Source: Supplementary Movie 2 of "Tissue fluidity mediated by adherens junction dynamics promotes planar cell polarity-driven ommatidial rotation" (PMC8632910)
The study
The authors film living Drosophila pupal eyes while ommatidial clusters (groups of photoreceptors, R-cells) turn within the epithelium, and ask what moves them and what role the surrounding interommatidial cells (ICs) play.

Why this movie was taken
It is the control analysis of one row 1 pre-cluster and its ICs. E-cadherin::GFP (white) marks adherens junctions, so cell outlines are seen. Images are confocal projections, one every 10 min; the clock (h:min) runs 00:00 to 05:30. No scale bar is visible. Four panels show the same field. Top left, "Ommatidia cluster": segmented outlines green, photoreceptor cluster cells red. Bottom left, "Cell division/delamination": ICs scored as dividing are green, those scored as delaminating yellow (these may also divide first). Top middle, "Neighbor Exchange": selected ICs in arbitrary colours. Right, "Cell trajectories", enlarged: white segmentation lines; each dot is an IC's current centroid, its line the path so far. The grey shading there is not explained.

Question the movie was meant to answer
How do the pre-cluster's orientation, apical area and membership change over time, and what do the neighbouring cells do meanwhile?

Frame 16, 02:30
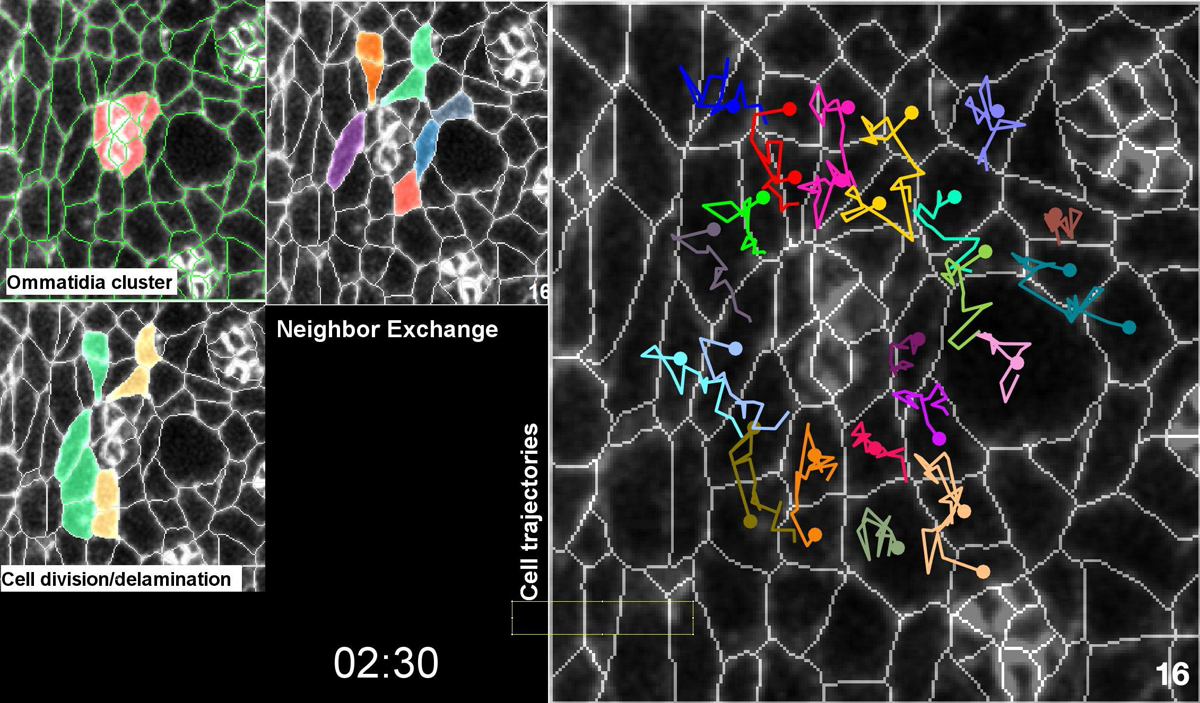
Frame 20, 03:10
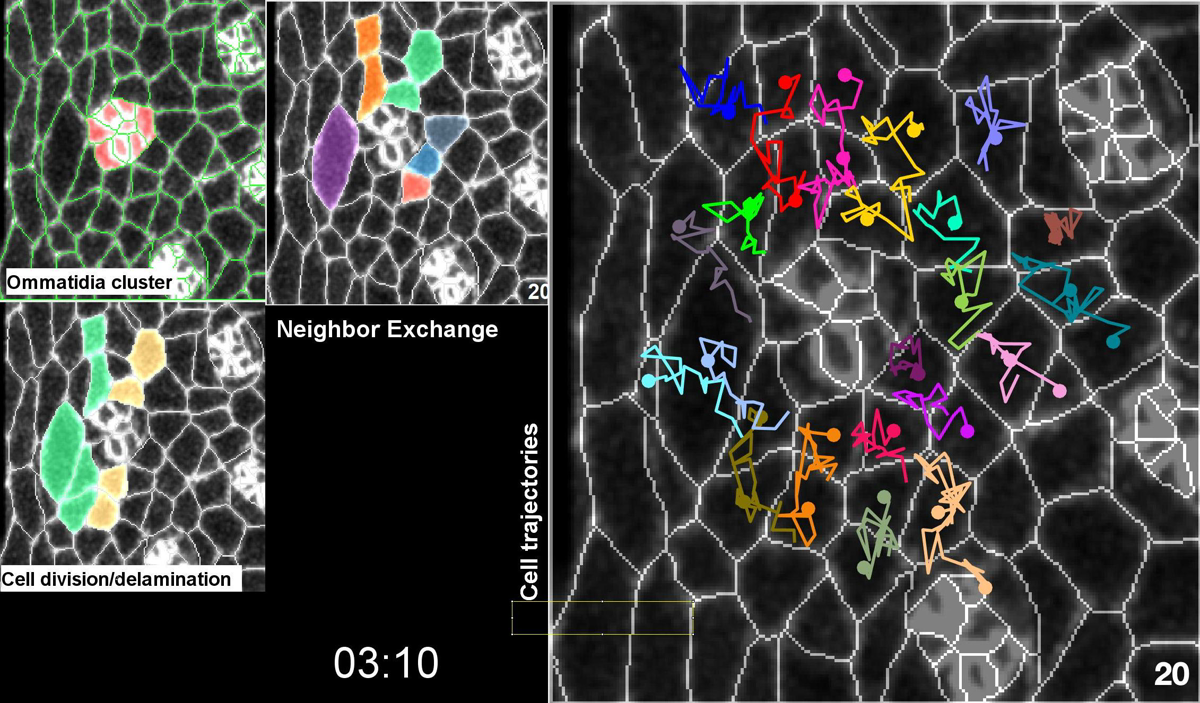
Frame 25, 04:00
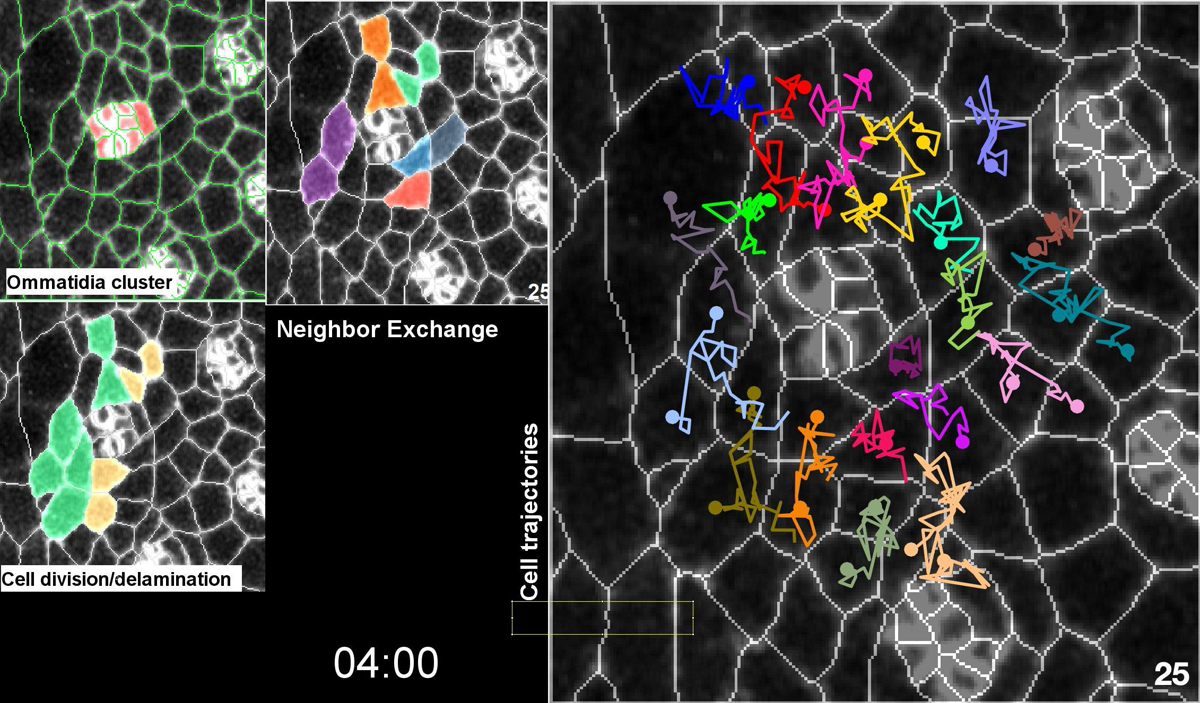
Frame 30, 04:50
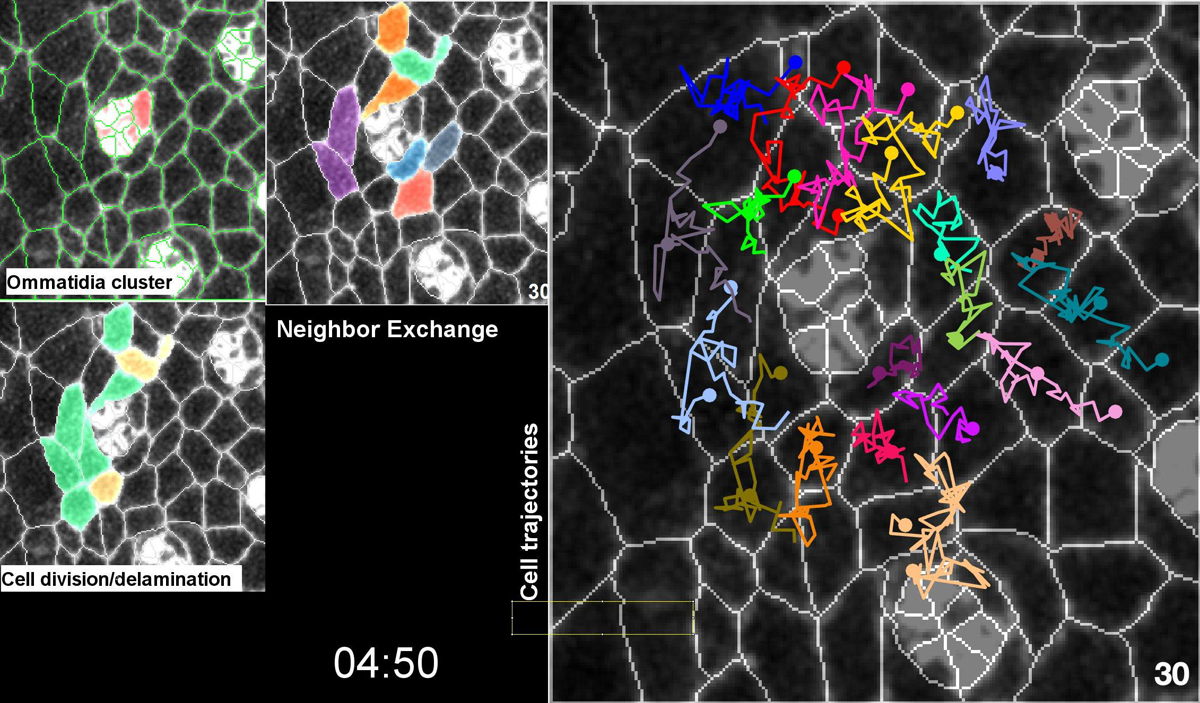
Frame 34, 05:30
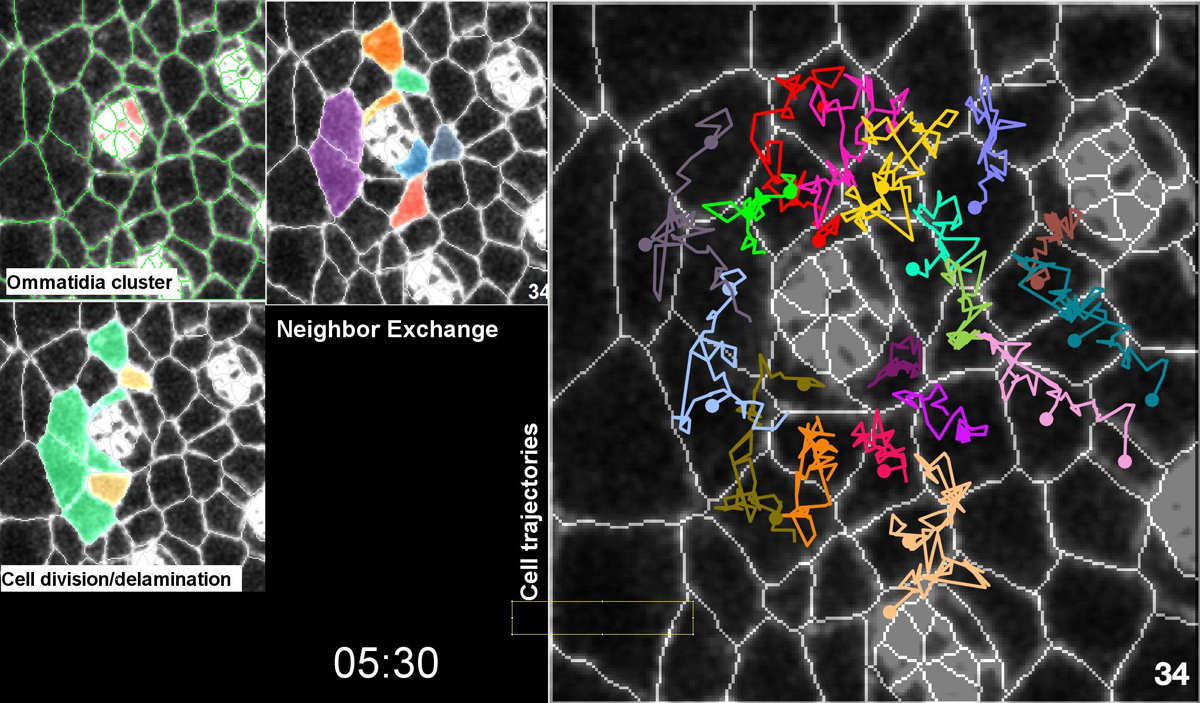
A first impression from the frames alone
The last step of rotation coincides with IC loss, not with mitosis. Seen: R-cell axes pause from 03:10 to about 04:30, then advance about 15° by 05:10, with no rounded IC pressing on the cluster. ICs near both ends shrink and disappear between about 04:30 and 05:10. The two divisions that finish during the pause (03:30 and 04:10) bring no lasting turn. Inference: cell loss and the junction rearrangement that follows may lower resistance around the cluster and allow a step. Alternatively, rosette maturation could drive both on the same schedule.

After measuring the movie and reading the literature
Late eye-cluster turn overlaps nearby cell loss
In one filmed fly eye cluster, a slow stretch of turning was followed by a turn of roughly 10 to 15 degrees at about the time two, perhaps three, nearby cells were lost, but the two mapped losses were not touching the cluster, and nothing here shows that losing them caused the turn.

As a fly photoreceptor cluster matures it turns within the epithelium while some surrounding interommatidial cells (ICs) divide and others drop out. The first reader saw turning pause from 03:10 to 04:30, then advance about 15 degrees as ICs vanished at both ends, and suggested that cell loss frees the cluster.

The evidence against comes first. This is one cluster with one late turn. Steady turning fits the last two and a half hours as well as a pause and step, and steady turning with this jitter gives such a gain about one time in six. Two methods disagree on the net size over 04:30-05:10: 16 degrees by segmentation, 8-10 by image registration. The surrounding tissue turned only about 1 degree, but one of two neighbouring clusters also turned in that interval.

Cell loss is real but more distant than described. Two ICs scored as delaminating disappear, one below by 04:40 and one above by 05:00; a third is uncertain. Mapped by cell adjacency, 0 of these 2 touch the cluster: both sit in the second ring, and the third ring just before they vanish. The IC touching the upper-left end thins but survives. No rounded cell touches the cluster then.

Cause is untested. Two earlier episodes gained 15-17 degrees with no scored or tracked loss, so loss is not necessary for a turn. Those episodes are imperfect comparisons: one falls at R1/R6 recruitment, the other is partly rebound, and dividing cells lay nearby. In the only other movie that could test the idea, one loss followed its turn.

The source paper covers most of this. It describes rotation as pulses with back-turning, correlated with apical constriction at zero lag, shows this cluster's delaminating cells, plots delamination peaking near 350 minutes, and concludes that neither division nor delamination directly influences rotation rate. p35 or Diap1 left adult eyes normal, but the driver acts mainly in photoreceptor and cone precursors (established knowledge), I saw no count of blocked losses, and adult eyes miss timing, as a reviewer noted.

I infer a late rotation pulse overlapping the normal delamination window. My own check of its link to constriction was weak (r = 0.28-0.40, p = 0.15-0.06), so that part also stays inferred. What remains open is whether single losses shift pulse timing, which needs alignment across many clusters; apoptosis has been linked to genital rotation.

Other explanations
(a) IC loss permits the step: about 10%. For: the first loss (by 04:40) precedes the main turn (04:50-05:10) by 10-30 min; no earlier tracked IC was lost; nmo LOF, with 2% delamination against 20% in controls, under-rotates. Against: 0 of 2 scored lost ICs touch the cluster; two earlier episodes of similar gain had no loss; the single GOF loss follows its turn; sev>p35 and sev>Diap1 adult eyes look normal. That block is weaker evidence than it looks: sev-Gal4 acts mainly in R-cell and cone-cell precursors (established knowledge, not tested here), I found no count of delamination in those eyes, and adult angles miss timing. The LOF link is confounded by Nmo's effect on junctions.
(b) Rosette maturation, with R7 shrinking from 1026 to 697 px2 over frames 28-32, drives the turn and shares a schedule with loss: about 15%; not separable here from the best explanation.
(c) Jitter or projection artefact: about 10%. For: the tests against a step above, the fall back at 04:50, the shifted frame 32, the upper-right neighbour turning at the same time. Against: two methods agree in direction and field rotation is about 1 deg.
(d) Turning or cluster shrinkage causes the loss: possible, untested.

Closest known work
Nearest opened: PMC8632910 (the source). Same: this cluster, pulses, delamination timing. Differs: population averages and adult end points, no event-by-event alignment. What is left as new is only that untested alignment.
PMC6731590 (passages): ommatidial rotation losing synchrony without integrins; the returned passages do not test IC loss.
PMC4682055 (passages): male genitalia rotation; says apoptosis contributes to the movement, mechanism unclear, and cites work titled 'Apoptosis controls the speed of looping morphogenesis'. Same idea, another organ.
PMC4516037 (tried, not in the open collection): 'Coupling of apoptosis and L/R patterning controls stepwise organ looping', known by title only; the closest precedent by title.

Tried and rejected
Automatic outline labelling leaked between cells; replaced by seeded watershed. First field-rotation fit was stuck at zero and discarded (redone). Movie 1 automatic tracking gave implausible totals and low correlations. Dot counts by colour over-count, so only disappearances checked by eye were used. LOF/GOF registration jitters by several degrees per frame, so only multi-frame trends are quoted. Adjacency used the division panel's yellow cells shifted onto the segmented panel; panel correlation was moderate (0.48-0.62), and marker positions were checked in the picture.

